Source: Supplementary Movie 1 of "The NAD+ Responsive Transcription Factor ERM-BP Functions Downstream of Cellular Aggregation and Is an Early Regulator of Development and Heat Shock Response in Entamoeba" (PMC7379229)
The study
The authors study how Entamoeba parasites change from motile trophozoites to walled cysts, and what the NAD+-responsive transcription factor ERM-BP does in this process and in heat stress. Encystation is induced in the reptilian parasite E. invadens by low glucose and osmotic stress. Earlier work reported that aggregates and multinucleated giant cells can form in such cultures.

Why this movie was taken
It shows live E. invadens after 72 h in encystation medium in a 96-well plate, apparently a control line (the caption does not state the genotype). It is a single panel merging bright field (grey), Cyto11 (green, DNA) and calcofluor white (blue, cyst wall). 20x objective; images captured at 1 s intervals, movie made at 3 frames per second; no clock is printed. Scale bar 75 µm.

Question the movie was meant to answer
What kinds of cells are present at this stage, how do they differ in size, DNA and wall staining, and how do they behave over time?

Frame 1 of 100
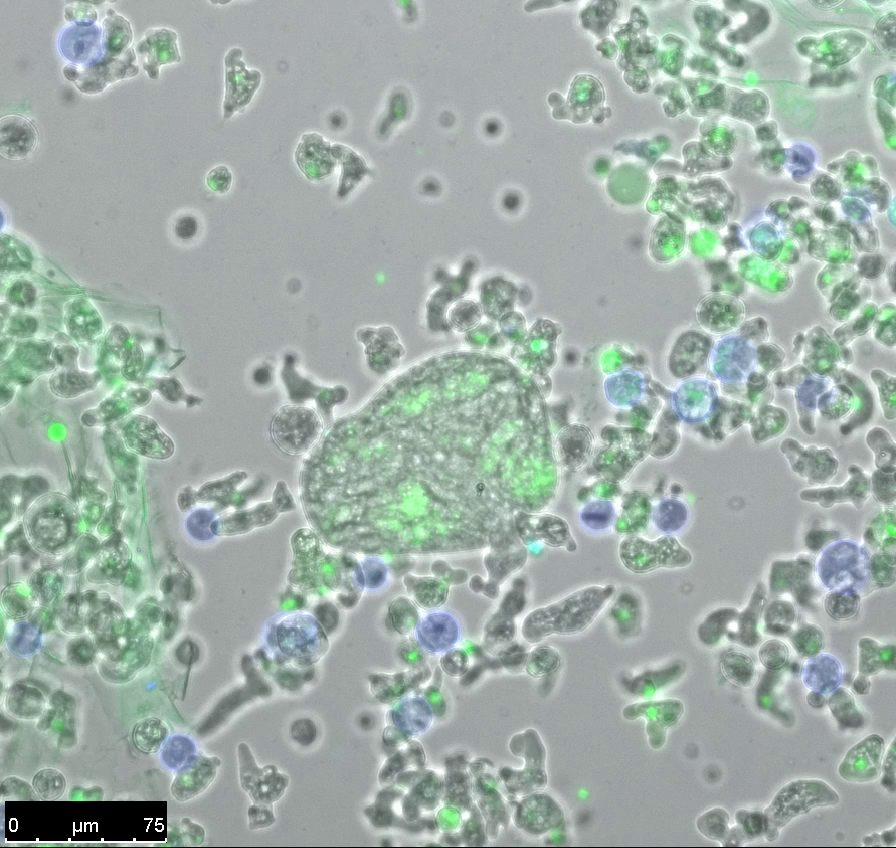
Entamoeba invadens survives outside its reptile host by changing from a crawling, feeding trophozoite into a dormant cyst. Low glucose and osmotic stress trigger the change. From other work, the amoebae first clump through surface lectins, then round up and secrete a chitin wall, while the nucleus divides to give four. Calcofluor reports that wall and Cyto11 reports DNA; the movie asks which cell types coexist at 72 h and how each behaves over about 100 s.

Encystation here is incomplete and asynchronous. A minority of cells are round, calcofluor-positive cysts roughly 15–25 µm across, many touching or embedded in clusters of unwalled amoebae. Most of the others lack wall stain, and their elongated, lobed shapes suggest trophozoites still able to crawl. Some round cells also lack calcofluor, so rounding alone does not identify a cyst.

One cell dwarfs the rest: about 120 µm across, granular, unwalled, with several separate Cyto11-rich patches. It is probably a multinucleated giant cell. In other E. invadens cultures such cells arise by repeated fusion of trophozoites, followed by nuclear division (PMC6079502); here the patches could also include ingested DNA. A fibrous, Cyto11-stained sheet among the clustered cells may be DNA released from lysed amoebae. Motility cannot be judged from one frame.

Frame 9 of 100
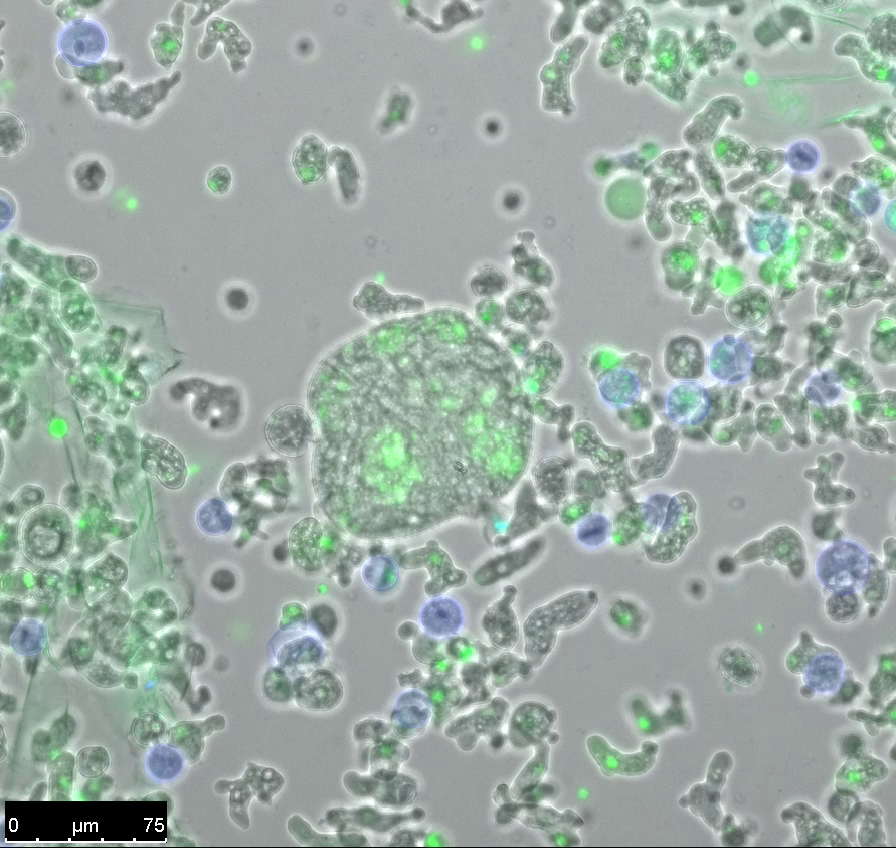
The giant cell is alive and motile: over about 8 s it pushes a broad lobe outward by roughly 20 µm, mostly within 2–3 s, then fills in the adjacent flank and becomes more compact. Such fast, smooth bulging fits bleb-driven movement, known in *Entamoeba*, where actomyosin contraction probably forces cytoplasm through a weakened cortex. The cell reshapes behind one continuous boundary, and its Cyto11 patches shift and deform with the granular cytoplasm, so it behaves as a single cell rather than a clump. The patches stay separate, which suits several nuclei or nuclear clusters but does not exclude ingested DNA. No fusion or division is visible.

Many small unwalled amoebae extend, bend and crawl, confirming that they are still trophozoite-like. Calcofluor-positive cysts keep their round outline and shift only slightly, probably jostled by neighbours. The Cyto11-stained sheet stays in place as amoebae rearrange around it, supporting an extracellular origin.

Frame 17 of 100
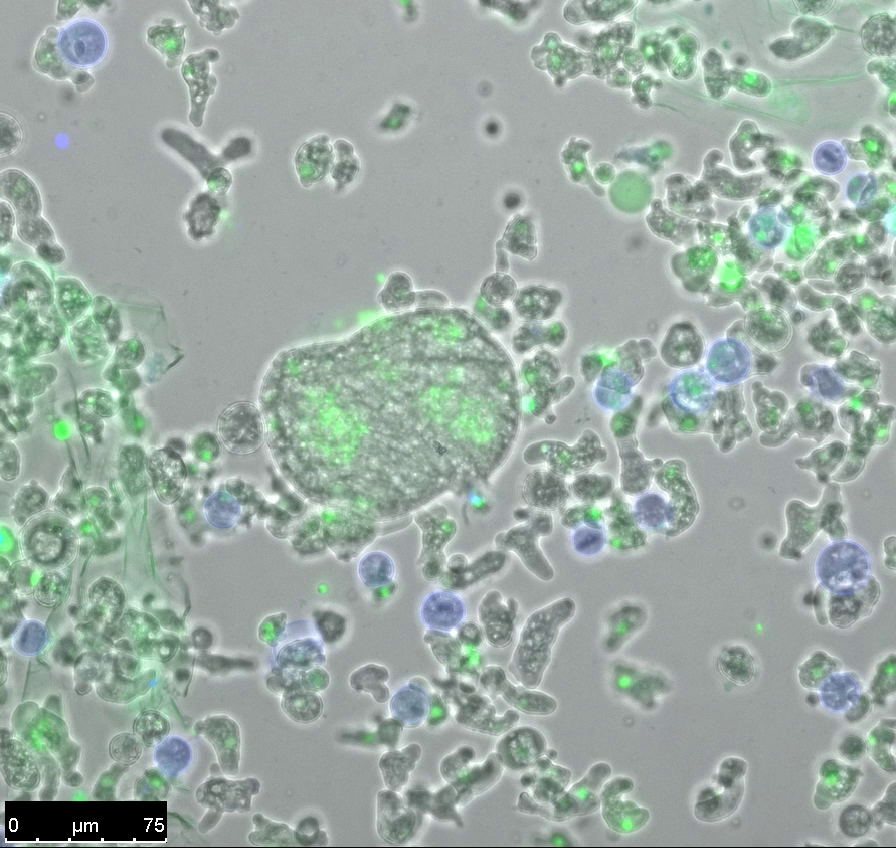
The giant cell makes a second surge, toward the opposite side from most of its small neighbours. Its front advances about 25 µm, nearly all within 2–3 s, and then almost stops. The opposite side draws in only slightly, so the cell lengthens. This burst and pause again suggests contraction driving cytoplasm into a broad bleb, rather than steady crawling. Both large Cyto11 patches move roughly 25 µm in the same direction, and the leading one loosens. The DNA-rich material is therefore probably carried by streaming cytoplasm, whatever its source.

The front shoves a round, unwalled cell ahead of it without deforming it much, and squeezes amoebae beneath its flank. Their outlines overlap the giant's edge, so neither fusion nor engulfment can be called.

Small amoebae keep extending and bending. One cyst in a cluster is carried over 10 µm yet stays round, a larger displacement than I noted before and probably passive. Another calcofluor-positive shell looks cup-like over a granular cell, perhaps incomplete or torn.

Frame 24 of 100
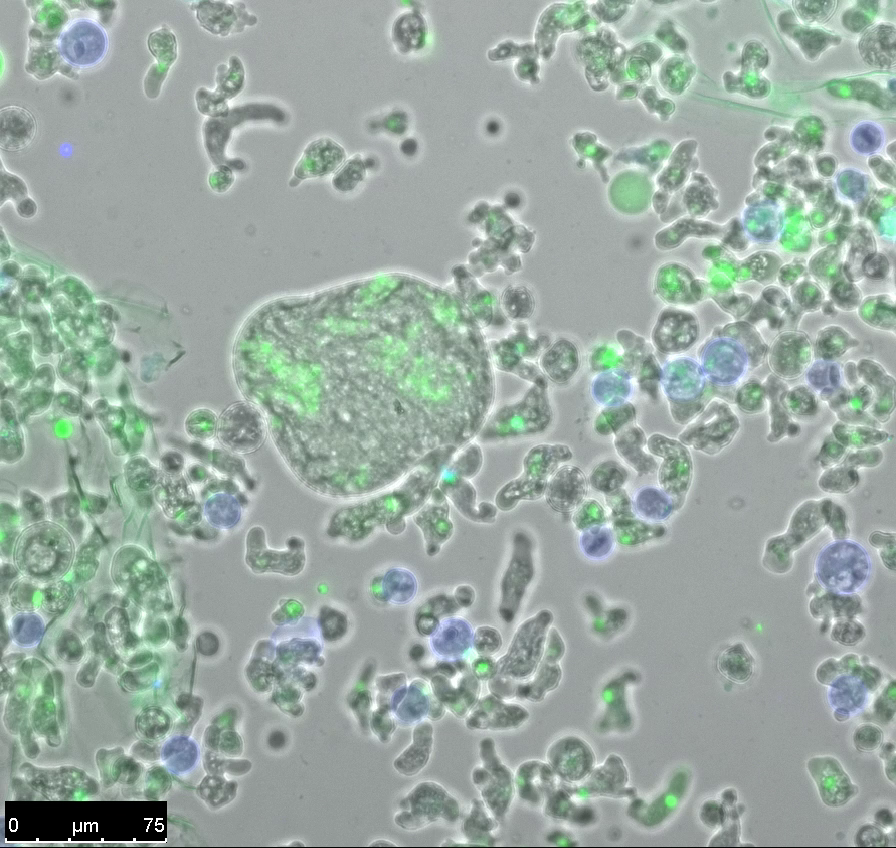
The giant cell cycles between shape change and pause. Within about 1 s its flattened flank bulges out by up to roughly 20 µm, the overlapping lower margin draws in, and the cell becomes nearly round. It holds that shape for about 5 s, then suddenly drives a new lobe about 13 µm toward its former front. Cortical tension probably builds during the pause until the cortex yields locally. The granules look streaked during both surges but point-like between them, and the leading Cyto11 patch moves into the new lobe, supporting pressure-driven streaming. Cyto11 signal that seemed to lie outside the bulging flank probably reflects non-simultaneous channel capture, not expelled DNA.

As the lower margin withdraws, several amoebae that had overlapped it stand clear, still separate and motile. These contacts therefore led to neither fusion nor engulfment.

Below, a cyst with an attached Cyto11-positive cell shifts about 10 µm without losing its roundness, probably towed or pushed.

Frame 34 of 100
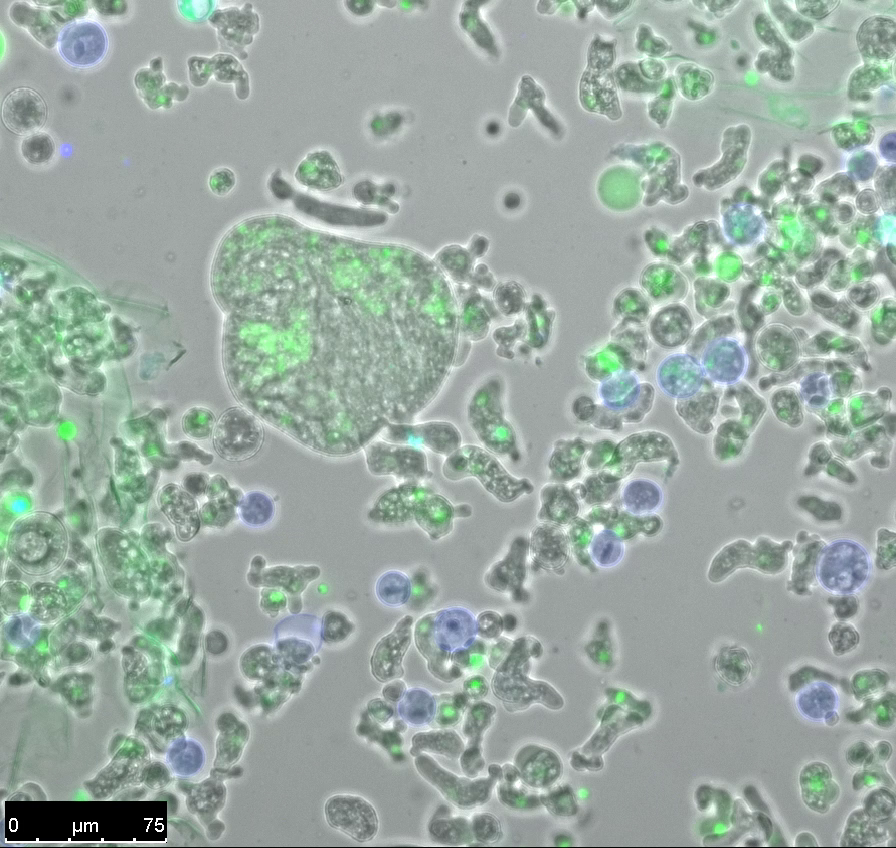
The giant cell fires another burst, one of a regular series. Its bursts now come roughly every 6 s (about 5–7 s apart since the first few seconds), while its neighbours keep no such rhythm, so the timing belongs to this cell. Tension probably builds during each pause, is released when the cortex yields, and builds again. After about 5 s of slow filling at the shoulder, the cell pushes out a rounded, necked lobe, roughly 35–40 µm wide, within about 2 s. Over the next 3 s the neck widens and the neighbouring flank fills in, leaving one notch. The opposite margin withdraws by nearly 20 µm, continuing a rear withdrawal under way since the start, so the whole cell gains ground. The abrupt, narrow-based lobe strengthens the bleb reading: cortex or membrane attachment probably fails locally, and contraction drives cytoplasm through the gap.

Streaked granules and a central Cyto11 patch sweep some 35 µm toward the advancing flank, while the other large patch moves less and stays compact. Flow is therefore uneven inside the cell, and the DNA-rich regions are not locked together.

A slender, unwalled amoeba ends up stretched along the new flank, but remains outside. Nearby, one cyst moves about 17 µm without changing shape, probably displaced by amoebae touching it.

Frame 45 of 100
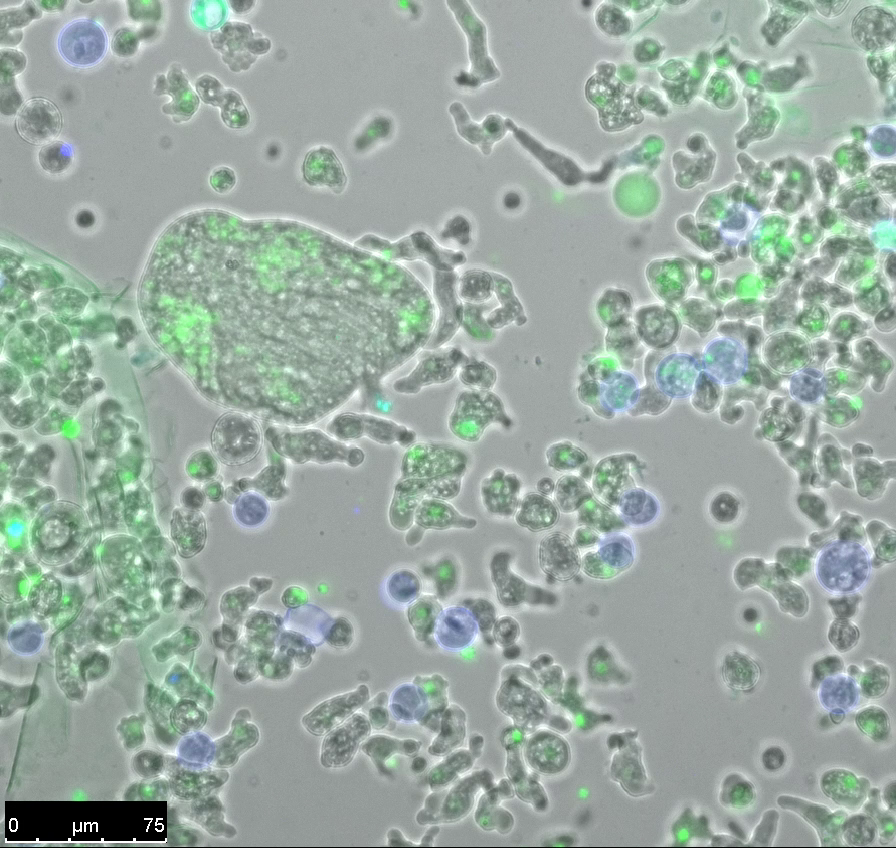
The giant cell keeps travelling by coupling front expansion to rear withdrawal. The earlier notch fills within about 2 s, the front pauses for roughly 3 s, and then a new shoulder lobe opens and carries it on before it stalls again. In all, the front gains about 35 µm toward the DNA-stained sheet, while the rear withdraws only about 12 µm, so the cell stretches to about 140 µm. The two large Cyto11 patches travel about 35–45 µm with the front, but the rear patch moves only about 12 µm. Cytoplasm is probably streaming forward from a slower, contracting rear. The lower rear margin is drawn to a point beside a bright stained particle, which follows by some 20 µm, probably towed from a sticky, uroid-like tail. Unwalled amoebae line the receding margin but stay separate, with no clear fusion or engulfment.

In the dense cluster, a cell that had filled a calcofluor-positive sphere starts to leave it. Over the last 3–4 s its granular body draws to one side, and its nucleus-sized Cyto11 spot reaches the wall outline, leaving pale space behind, while the calcofluor outline stays round. The wall is therefore probably an open shell with a motile amoeba inside, rather than a sealed cyst. Nearby intact cysts remain round and passive.

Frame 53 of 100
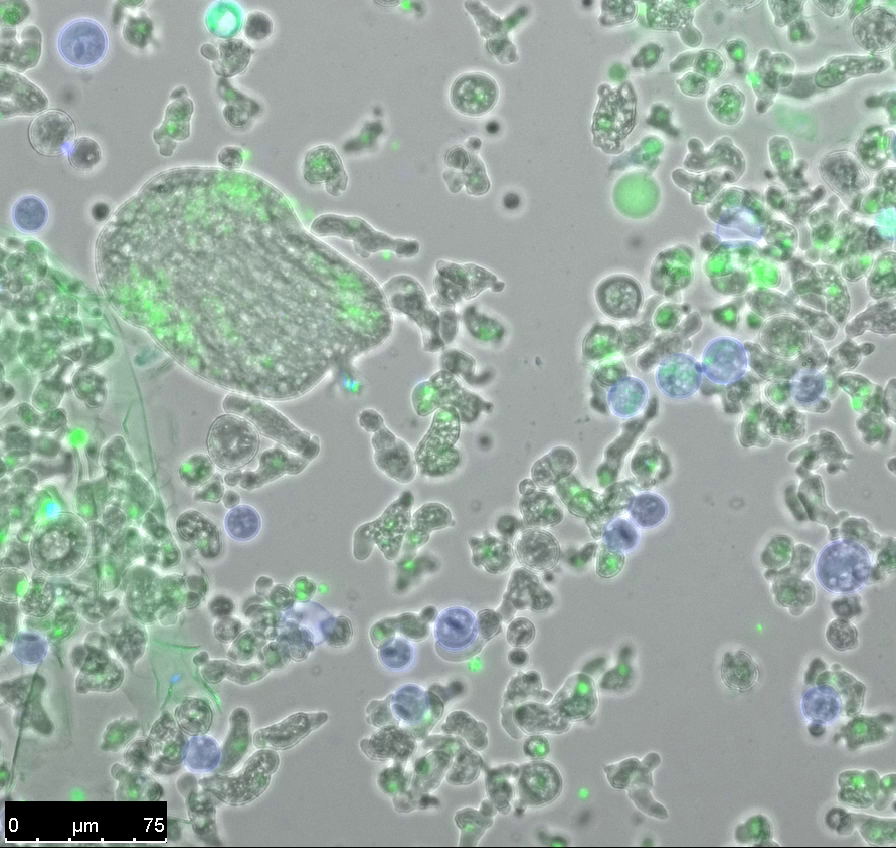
The giant cell now moves its whole body, because front and rear shift in step. After about 3 s nearly at rest, a lobe jumps some 17 µm past the DNA-stained sheet within about 1 s, and the rear draws in by about 7 µm. The cell stalls for 3 s; then the upper flank swells by about 13 µm as the rear draws in again. Over the interval both ends gain about 20 µm, so the earlier stretching stops. The second bulge opens away from the sheet, which presses on the lower front and probably hinders expansion there. The rear Cyto11 patch now travels about 25 µm. Granules stay streaked through the pauses, so streaking alone does not mark a surge; it may partly reflect aligned cytoplasm. The particle follows the pointed tail, supporting a tether.

The calcofluor shell in the cluster now empties almost completely. The dark body inside shrinks to a small remnant at the rim, and about three-quarters of the interior becomes pale, yet the shell keeps its round outline. Chitin walls open on one side, with or without a cell, are known from E. invadens encystation cultures, at low frequency without drug treatment (PMC8552601). Calcofluor alone therefore does not prove that a sealed cyst is present.

The upper flank shoves a small round cell about 12 µm without engulfing it. One intact cyst swings about 30 µm, partly back again, still round, probably tugged by amoebae.

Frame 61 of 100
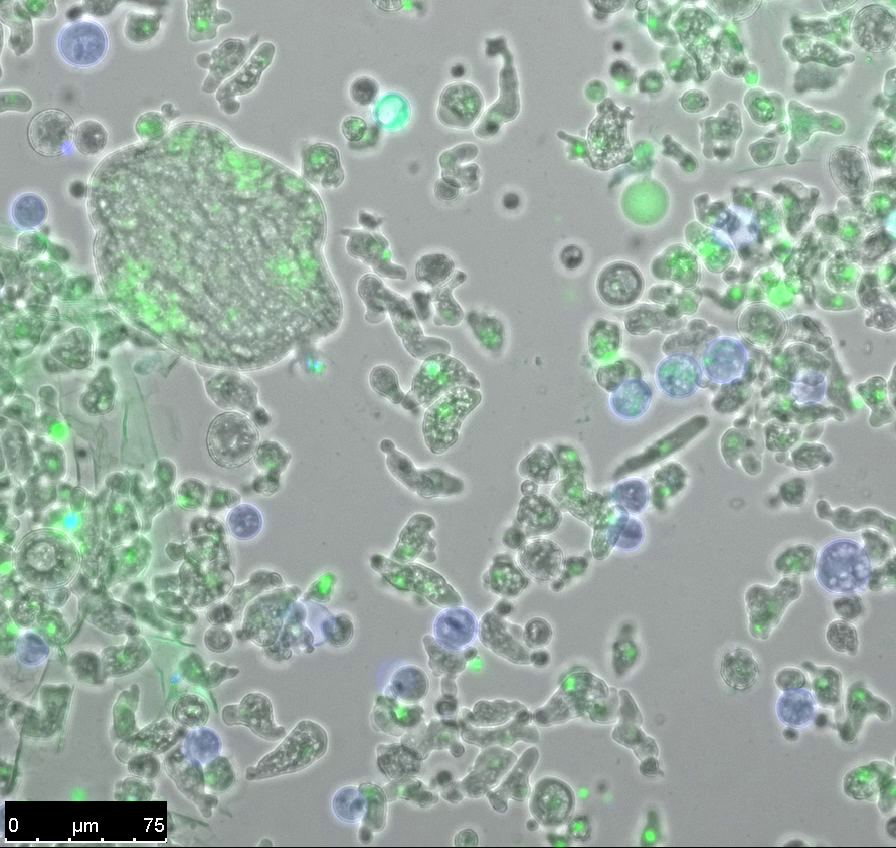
The giant cell turns: its former front beside the DNA-stained sheet almost stops, while expansion shifts to the upper margin. Within about 1 s the upper flank bulges by roughly 15 µm, then the cell pauses for about 4–5 s before the top surges another 10 µm or so within 2 s, in keeping with its roughly 6 s rhythm. The rear draws in during both bursts, about 20 µm in total, so contraction there probably drives cytoplasm wherever the cortex yields. The turn fits hindrance by the sheet, without proving it.

The rear Cyto11 patch travels nearly 30 µm inward, yet the one nearest the sheet barely moves, so streaming carries some DNA-rich regions and bypasses others. The first bulge folds the flank into a notch against a slender amoeba, which later stands free: this was not an engulfing cup.

The emptied calcofluor shell is entered again. First one dark lobe, then two, appear inside its rim beside amoebae pressed against it, so neighbours probably probe the opening.

Two cysts, each with an attached cell, are swept 70–90 µm within 3–4 s and stay round. That is probably passive, through released tethers or local currents.

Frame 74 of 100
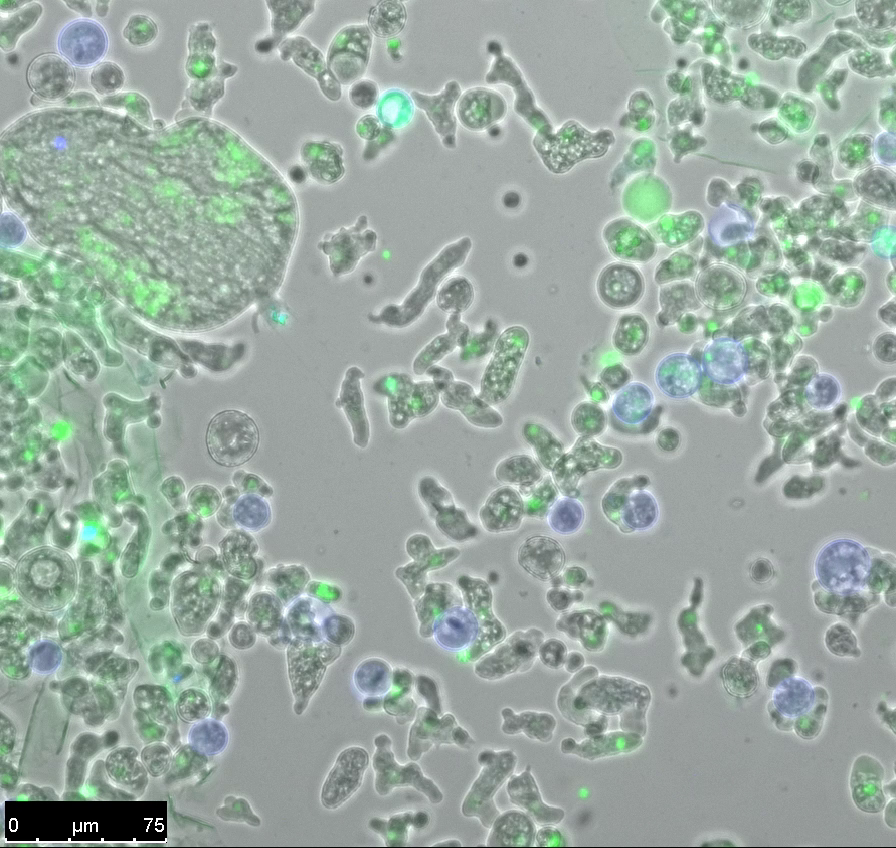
The giant cell resumes travel along the upper edge of the DNA-stained sheet, so the sheet steers or slows it at most. Its front gains roughly 12 µm within 2 s, fills slowly for several seconds, then throws out a broad lobe of at least 15 µm in about 2 s and leaves the view. A notch remains where the lobe joins the upper body, as expected of a bleb. The rear draws in more evenly, by about 20 µm, still trailing its bright particle.

Granules line up toward the new lobe, but its tip holds little Cyto11 signal; DNA-rich patches lag or stretch, so cytoplasm probably flows past them.

The front displaces two round unwalled cells by about 25 µm, then a cyst by about 12 µm without deforming it. A calcofluor-positive speck keeps its place as the lobe overlaps it, so it was probably overrun, not ingested.

Elsewhere, two neighbouring cysts drift apart among moving amoebae. The open calcofluor shell changes tenants: the lobes inside withdraw until it is almost wholly pale, then a dark lobe enters its lower side. The outline stays near-round throughout, so the cup shape comes from amoebae moving in and out, not from the wall collapsing.

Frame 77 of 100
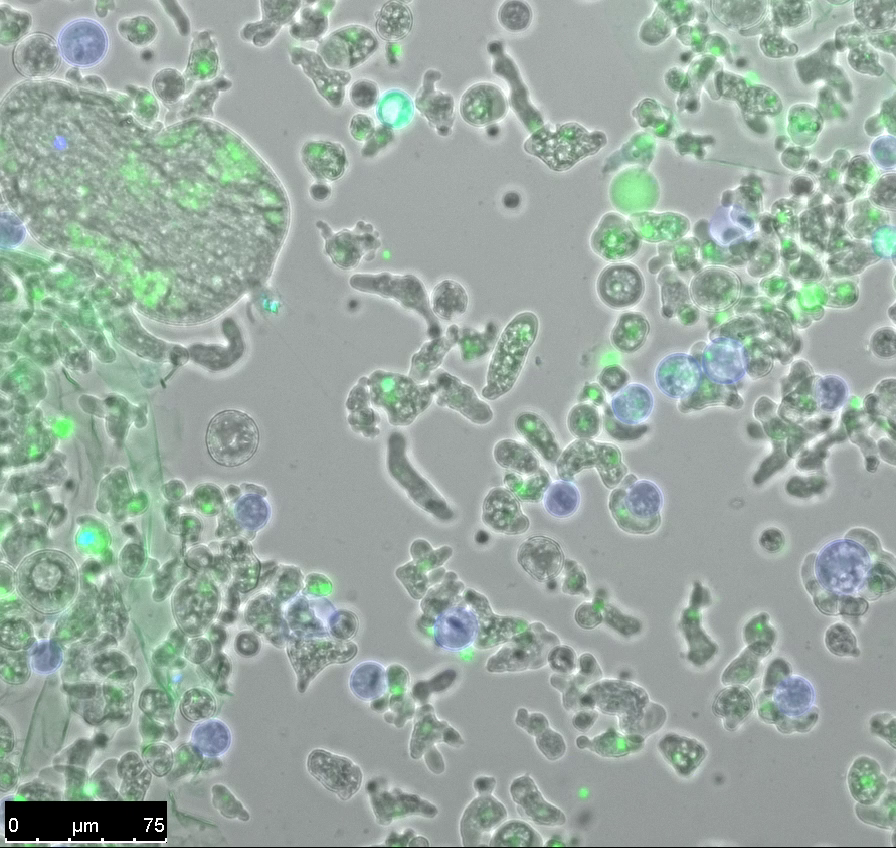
The giant cell now expands sideways rather than ahead. It changes little for about 2 s, then within the last second its upper forward shoulder bulges by roughly 12 µm, deepening the notch beside it. The rear draws in only about 4 µm, with its particle still following. The large Cyto11 patches barely move and the new bulge holds little stain, so contraction probably pushed mainly nearby granular cytoplasm into a locally weakened cortex. The bulge shoves a round unwalled cell about 11 µm, while the cyst beyond stays put.

Small amoebae remodel as quickly: one slender cell swings round and another stretches to about 45 µm.

A round unwalled cell glides nearly 70 µm past these attached amoebae at steady speed without changing shape. That is probably drift in a current, which strengthens that explanation for the cysts swept away earlier.

A second lobe pushes into the open calcofluor shell from the side, so two dark bodies now share it with a pale gap between them. The curved lines across the shell are the edges of these lobes; the wall itself holds its outline.

